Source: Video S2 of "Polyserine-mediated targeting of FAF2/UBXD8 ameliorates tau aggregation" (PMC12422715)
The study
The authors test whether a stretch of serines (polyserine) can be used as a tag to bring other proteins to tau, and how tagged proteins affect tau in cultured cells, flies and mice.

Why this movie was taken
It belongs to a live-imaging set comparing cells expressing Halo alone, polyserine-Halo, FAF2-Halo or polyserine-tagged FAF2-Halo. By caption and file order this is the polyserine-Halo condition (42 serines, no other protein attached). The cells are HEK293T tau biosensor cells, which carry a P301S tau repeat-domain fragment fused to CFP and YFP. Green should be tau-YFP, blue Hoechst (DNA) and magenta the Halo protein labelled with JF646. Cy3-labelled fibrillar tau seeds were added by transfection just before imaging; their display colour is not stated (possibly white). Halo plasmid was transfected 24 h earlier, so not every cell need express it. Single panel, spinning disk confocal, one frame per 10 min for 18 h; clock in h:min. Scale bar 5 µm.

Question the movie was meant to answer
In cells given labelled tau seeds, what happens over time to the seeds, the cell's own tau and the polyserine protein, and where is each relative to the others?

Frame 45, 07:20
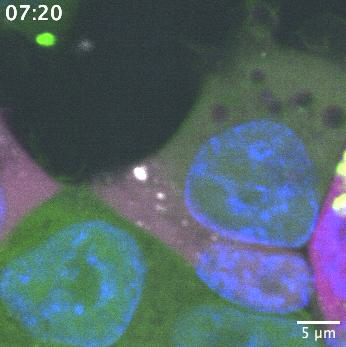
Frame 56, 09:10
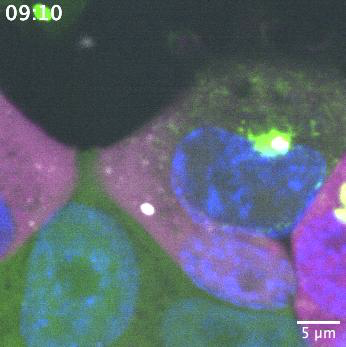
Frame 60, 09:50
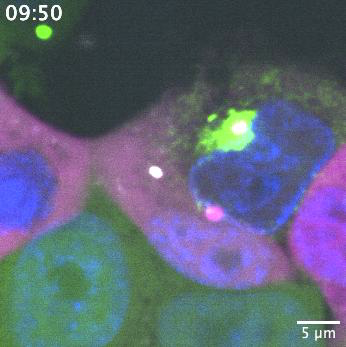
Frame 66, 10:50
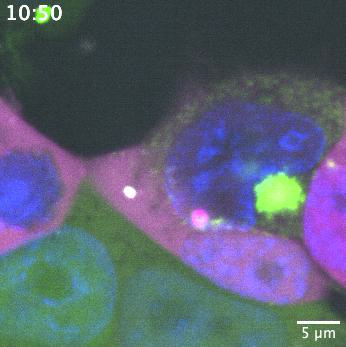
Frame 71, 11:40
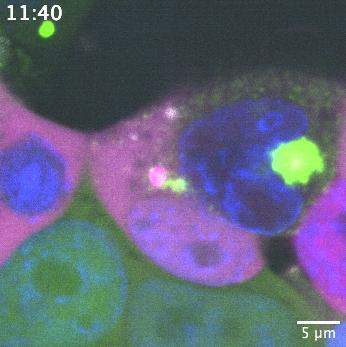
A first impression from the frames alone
A cytoplasmic tau aggregate drains the diffuse tau from the nucleus over about two hours. Seen: nucleoplasmic tau-YFP falls to less than a third of its starting level between about 08:40 and 11:00 while the aggregate outside the nucleus grows. A non-aggregating neighbour does not dim over the same time. The fall then stops, and so does clear aggregate growth. Inference: nuclear and cytoplasmic tau exchange fast enough to act as one pool, so the aggregate removes tau from a compartment it does not occupy. This could give a single-cell measure of conversion rate and of the concentration left at the end.

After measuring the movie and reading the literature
Tau clump outside nucleus empties the nucleus
In all three cells that could be measured while a large tau clump grew outside or against the nucleus, the evenly spread tau inside the nucleus fell by more than half, most simply because free tau leaves the nucleus and joins the clumps, though that movement itself was not observed.

No test here follows a molecule from nucleus to aggregate, and total tau cannot be summed because 39-48% of aggregate pixels are clipped in a single plane. What can be measured is the nuclear level, and it falls.

The upper cell carries diffuse tau-YFP in nucleus and cytoplasm, the nucleus brighter. From about 07:30 a seed-bearing aggregate grows at the nuclear edge, and by 09:00 it sits in a dent in the nucleus. With the aggregate excluded, nuclear green falls from 60 to 17 by frame 67 and then to about 14; in Hoechst-poor nucleoplasm it falls from 59 to 10. The 10-90% fall takes about two and a half hours, centred near 09:25, one or two frames after the midpoint of aggregate growth. A neighbour without an aggregate stays at 77-80 to frame 75, background is flat and Hoechst barely changes. The observation is real.

It repeats in 3 of 3 cells that could be scored with a large aggregate: this one, the lower polyserine cell (60 to 25) and a Halo-only cell in Video S1 (92 to 33 as its aggregate grew from 99 to 2,075 pixels). The Halo cell's neighbour without a large aggregate rose from 73 to 84. Polyserine is thus not required. A FAF2 cell with a small aggregate fell only from 75 to 56. Two more aggregate-bearing cells could not be scored.

Some measurements speak against a pure aggregate effect. The upper nucleus had drifted from 75 to 60 before its aggregate appeared, the lower cell from 60 to 50 before its aggregate was clearly growing, and a FAF2-PS cell fell from 79 to 62 with hardly any aggregate. Turnover or reduced expression may explain declines of that size, but not the steep later fall in the three cells.

The simplest account is that the tau fragment exchanges across the nuclear envelope faster than it is consumed, so cytoplasmic sinks empty both compartments. The lack of a nuclear gradient fits, and passive exchange of small fluorescent proteins is established. The sink includes many puncta and a perinuclear ring; a faint body within the nuclear outline at frames 62-68 leaves room for some capture inside the nucleus, as described in these reporter cells. The end level overlaps colour bleed and is not a critical concentration.

The source paper prints this field in Figure 4A, where the dark nucleus is visible, and plots aggregate growth with a plateau in 4B; the passages I read do not mention nuclear tau. Depletion of a nuclear protein by aggregates is published for TDP-43. What remains new is the time course, well resolved in one cell: an expected effect of modest novelty.

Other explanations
1. Nuclear tau aggregates in place or at the rim. For: rim puncta from frame 54 and a faint body within the nuclear outline at frames 62-68; a cytoplasm, ring, nucleus sequence is described in these reporter cells. Against: the faint body is small and appears after most of the fall. About 10% as main cause; may contribute; may be an invagination tip.
2. Loss of total tau (degradation or reduced expression). For: declines of about 20% without large aggregates; total cannot be summed. Against: the steep fall is timed to aggregation and adjacent cells hold. About 12% as main cause.
3. Envelope or transport failure. For: envelope disruption reported in an aggregate-bearing tau line (PMC8428099). Against: RAN and NLS-mCherry ratios unchanged in these reporter cells (PMC12934672); leakage would equalise rather than invert. About 2%.
4. Bleaching, focus or display scaling: neighbour, background and Hoechst exclude it for the upper cell. About 1%.
5. FRET or self-quenching: could change aggregate brightness but does not explain dimming of diffuse nuclear signal.

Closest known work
Nearest by kind: PMC10023653 (opened by keyword): aggregation-prone TDP-43 sequesters and depletes free normal nuclear TDP-43 in live cells, including with cytoplasmic inclusions. Same logic, different protein that is actively nuclear.
Nearest by system: PMC12934672 (opened, part of Results): same biosensor cells, live imaging of cytoplasmic, then perinuclear-ring, then nuclear aggregates. The passages read do not measure diffuse nuclear tau; its figures and movies were not seen and may show it.
PMC9934293 (opened by keyword): live tau-YFP growth at SRRM2 and polyserine bodies; no nuclear-loss measure found.
PMC3557157 (opened by keyword): passive nucleus-cytoplasm eGFP exchange and mutant huntingtin exchange with inclusions; supplies the mechanism.
PMC8368079 (opened by keyword): yeast huntingtin inclusion growth set by a threshold cytoplasmic concentration.
PMC7614924 (opened by keyword): seeded tau assemblies in HEK cells multiply and plateau near one day; not the nuclear pool.
PMC8428099 (opened by keyword): envelope disruption with tau inclusions.
Left as new: the time course of nuclear diffuse tau loss in single cells (3 cells, one well resolved).

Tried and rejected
Mass balance: clipped pixels and one plane. Residual concentration: confounded by Hoechst, Halo and Cy3 colour. Lag analysis: broad, excludes only large lags. Third event in the main movie (upper-left cell, green blob from about frame 25): tried, not scorable, since the cell leaves the frame; before leaving, its diffuse green was 46 at frame 25, 41 at 34 and 38 at 37. FAF2 upper-right cell: tried, nuclear region 71 to 54, then 105 when an aggregate and mitosis enter the region; not scorable. Automatic tracking of the green neighbour failed after about frame 62 and was replaced by hand-placed circles. Hand-placed regions missed the nucleus at frames 72 and 82 of the lower cell and at the last S3 point, so were dropped. Aggregate counts for the lower cell include the upper cell's aggregate in some frames and were not used. Searches for nuclear tau loss in reporters found no direct report, which does not show there is none.

